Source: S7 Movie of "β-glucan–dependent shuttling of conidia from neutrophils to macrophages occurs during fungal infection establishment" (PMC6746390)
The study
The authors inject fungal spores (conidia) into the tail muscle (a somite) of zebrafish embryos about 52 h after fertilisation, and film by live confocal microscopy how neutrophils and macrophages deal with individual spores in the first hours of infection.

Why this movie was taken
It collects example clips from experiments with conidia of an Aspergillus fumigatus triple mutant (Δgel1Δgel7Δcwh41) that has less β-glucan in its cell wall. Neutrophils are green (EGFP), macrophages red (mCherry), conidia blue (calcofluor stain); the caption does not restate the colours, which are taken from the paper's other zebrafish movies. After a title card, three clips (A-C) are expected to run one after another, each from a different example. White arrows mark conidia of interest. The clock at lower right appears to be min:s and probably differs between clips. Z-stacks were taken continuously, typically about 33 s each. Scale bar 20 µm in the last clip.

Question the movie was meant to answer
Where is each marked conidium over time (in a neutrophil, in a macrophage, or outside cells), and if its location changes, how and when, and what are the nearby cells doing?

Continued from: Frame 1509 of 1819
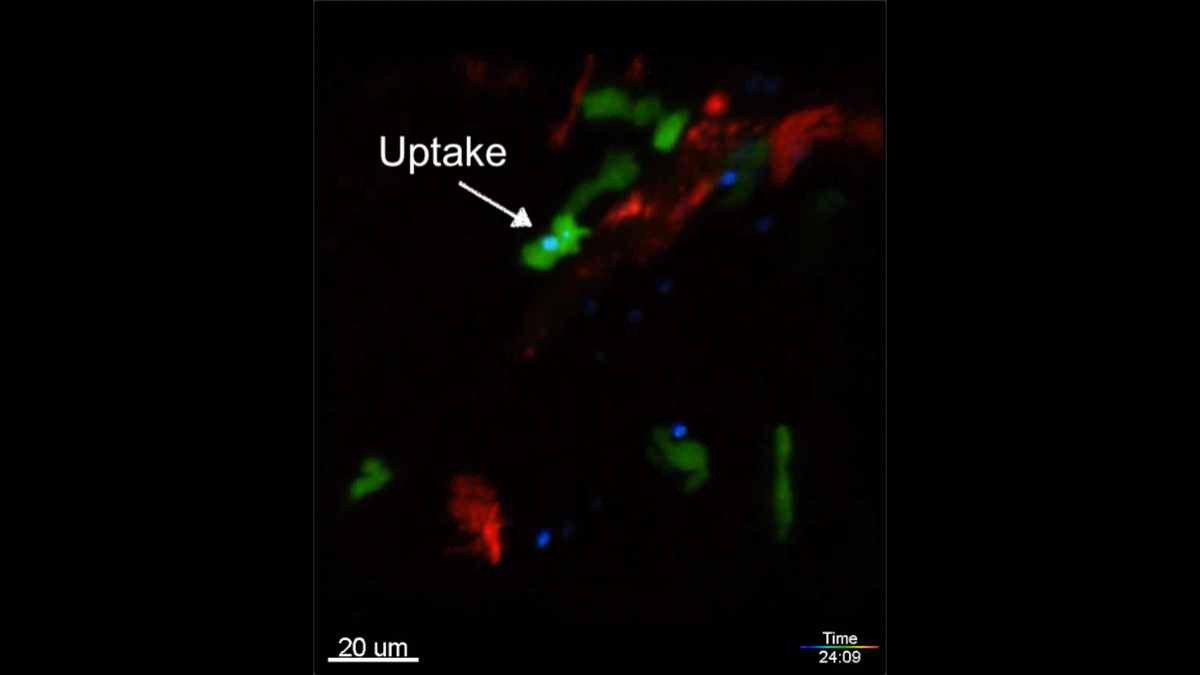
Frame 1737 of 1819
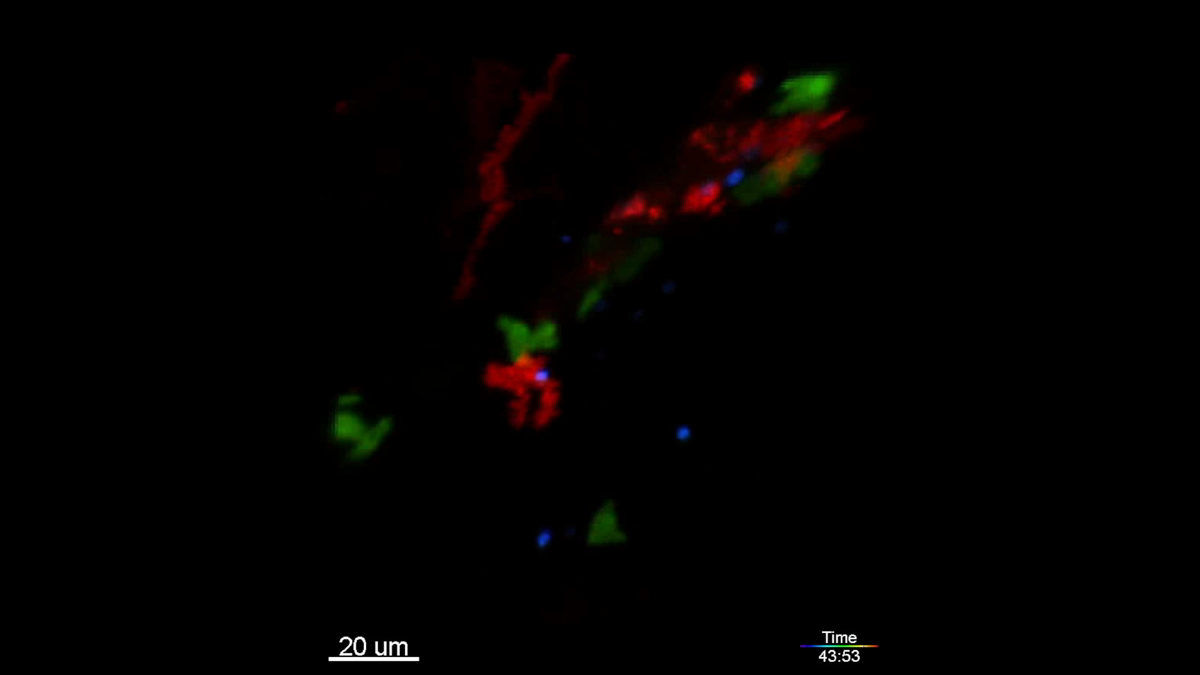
The neutrophil passes its conidium directly to a macrophage, confirming the expected recipient. By 29:05 the neutrophil has carried the spore about 25 µm, and an elongated macrophage lies only several µm ahead. The two touch from about 31:17. At 32:23, labelled shuttle, the spore sits at the end of the neutrophil's thin tail, touching the macrophage's forked tip. At 32:55, one stack later, mCherry already overlies the spore while the neutrophil still touches the macrophage but no longer the spore. By 34:01 the donor has crawled some 25 µm away, intact. The spore barely moves during the handover, and little EGFP enters the macrophage, so lysis and engulfment of the donor are unlikely.

As in drop-off, the cargo trails at the rear first; here a recipient already touches that tail, which supports the shared-first-step guess. Whether a phagosome opened or a surface spore was pulled off remains unresolved. The smaller calcofluor spot that had lain in this neutrophil's outline does not travel with it and is bare by about 27 min, so the cell shed one particle and handed over the other.

The macrophage spreads and keeps the spore through 43:53 although neutrophils repeatedly touch it, so contact does not reverse the transfer. The central spore remains bare after its neutrophil leaves.

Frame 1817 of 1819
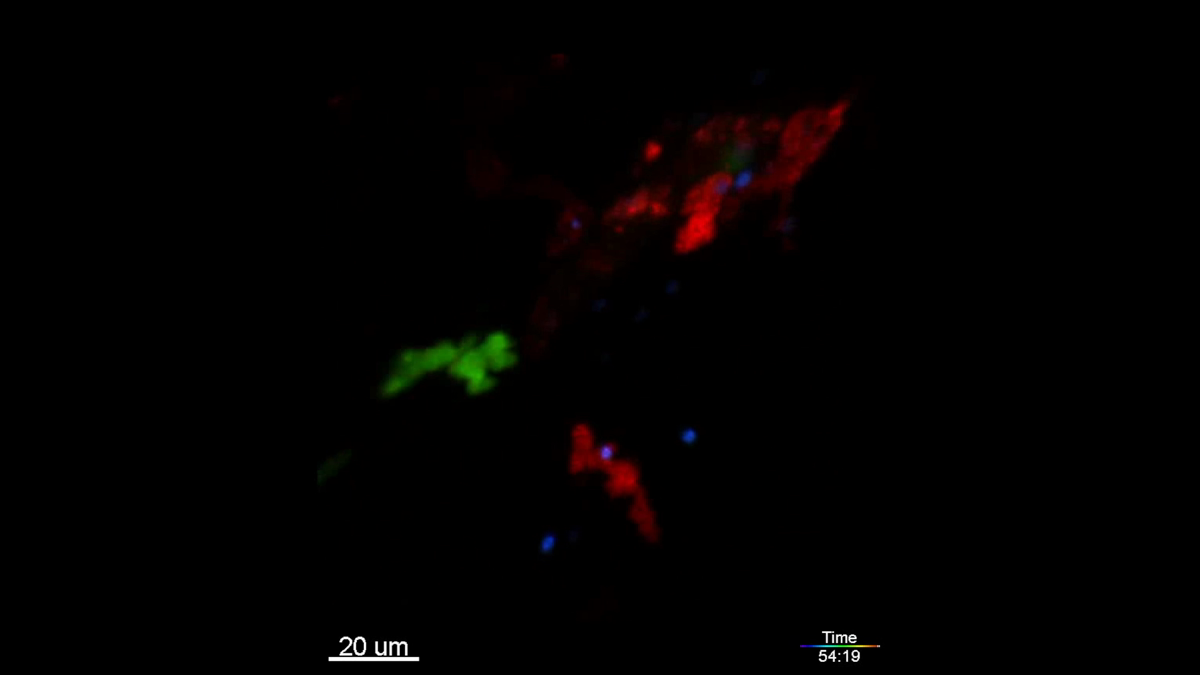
The macrophage keeps the shuttled conidium to the end of the clip, about 20 min after receiving it, and carries it roughly 20 µm between 48:49 and 54:19. The spore travels inside the mCherry outline as the cell changes shape, so this is true uptake. Neutrophils test that hold: EGFP overlaps the spore at 45:32 and 47:44, and a patch lies over the macrophage body at 48:49. By 50:28 a neutrophil sits at the macrophage's far end without the spore, and by 52:40 no EGFP remains, so it probably crawled across the macrophage and was not eaten.

The macrophage extends a long process by 47:44, then retracts it, probably probing the tissue. The central spore and another bright one nearby stay bare, so a loaded macrophage does not collect every spore within reach. A dim conidium near the other macrophages shifts about 4 µm and acquires faint mCherry around it, a possible late uptake. In these clips neutrophils pass spores on and macrophages retain them, though wild-type comparison is still needed to assign any role to β-glucan.

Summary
Neutrophils act as mobile, temporary carriers of *Aspergillus* conidia, while macrophages that receive spores keep them for as long as filmed. In clip A (clock probably h:min), neutrophils collected two apparently free conidia by 0:17-0:22, one of them after an earlier neutrophil had covered and left it. One was left bare from 0:23 to 0:33 and held by a neutrophil again at 0:34. The other lay bare from 0:43 to 0:45 between two clearly different neutrophils. Both were carried to the injection site, where one was probably dropped again.

In clip B (min:s), a spore was dropped by a neutrophil at 10:26, lay free for about 4 min, and was taken up by a macrophage from 15:54. Another neutrophil brought its spore to a second macrophage, which held it by 27:25.

In clip C, one spore was released hesitantly between 16:27 and 22:29, was inside a different neutrophil by 23:36, and passed to a macrophage between 32:23 and 32:55. That macrophage kept it to 54:19. No donor visibly lysed, so living cells probably released or handed over their cargo.

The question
The movie answers most of this. It locates the marked conidia well. Clip A's spores go from outside cells to neutrophils, back outside, and to neutrophils again, each with a resolved free interval (frames 181-597). Clip B shows neutrophil to outside to macrophage (777-1005), then a direct neutrophil-to-macrophage shuttle whose donor can be followed (1005-1185). Clip C shows neutrophil, drop-off, a second neutrophil, then direct transfer to a macrophage (1281-1737), retained to frame 1817.

Neighbouring cells crawl, touch and often ignore spores. Unresolved are whether donors opened a phagosome or shed a surface-bound spore, which of two mingled spores was dropped in clip B, and any β-glucan effect, since this movie includes no wild-type conidia.

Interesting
1. Cargo sits at the neutrophil's trailing tip or periphery before releases in both drop-off and shuttle. Rearward flow may deliver spores to a shared release step, with a waiting macrophage deciding the route. Two shuttles in the study's S2 Movie, whose titles do not name this mutant, also show the spore at a neutrophil's tip against the macrophage. I am fairly sure of the position, but the mechanism is a guess. Faster imaging with membrane and phagosome markers, plus inhibition of rear contractility, would test it.

2. Neutrophil contact often fails to become uptake. Clip A's first spore was covered for three stacks and left, clip C's marked spore was cupped again and released, and the central spore there was touched repeatedly but never taken. Such spores may lack exposed ligands or opsonins, or lie at another depth. The lack of stable uptake is clear, but true contact is less so in projection. Single-plane analysis, wall-ligand staining and wild-type conidia would help.

3. Macrophages retain spores despite neutrophil overlap (about 10-21 min in three cells), whereas neutrophils give them up. This may reflect firmer phagosomal enclosure, and it could matter because in other zebrafish work *A. fumigatus* conidia persist and later germinate inside macrophages (PMC6728357). I am moderately sure, from few cells and limited time. Longer tracking of many spores, with a phagosomal pH reporter, would test retention and enclosure in each host.

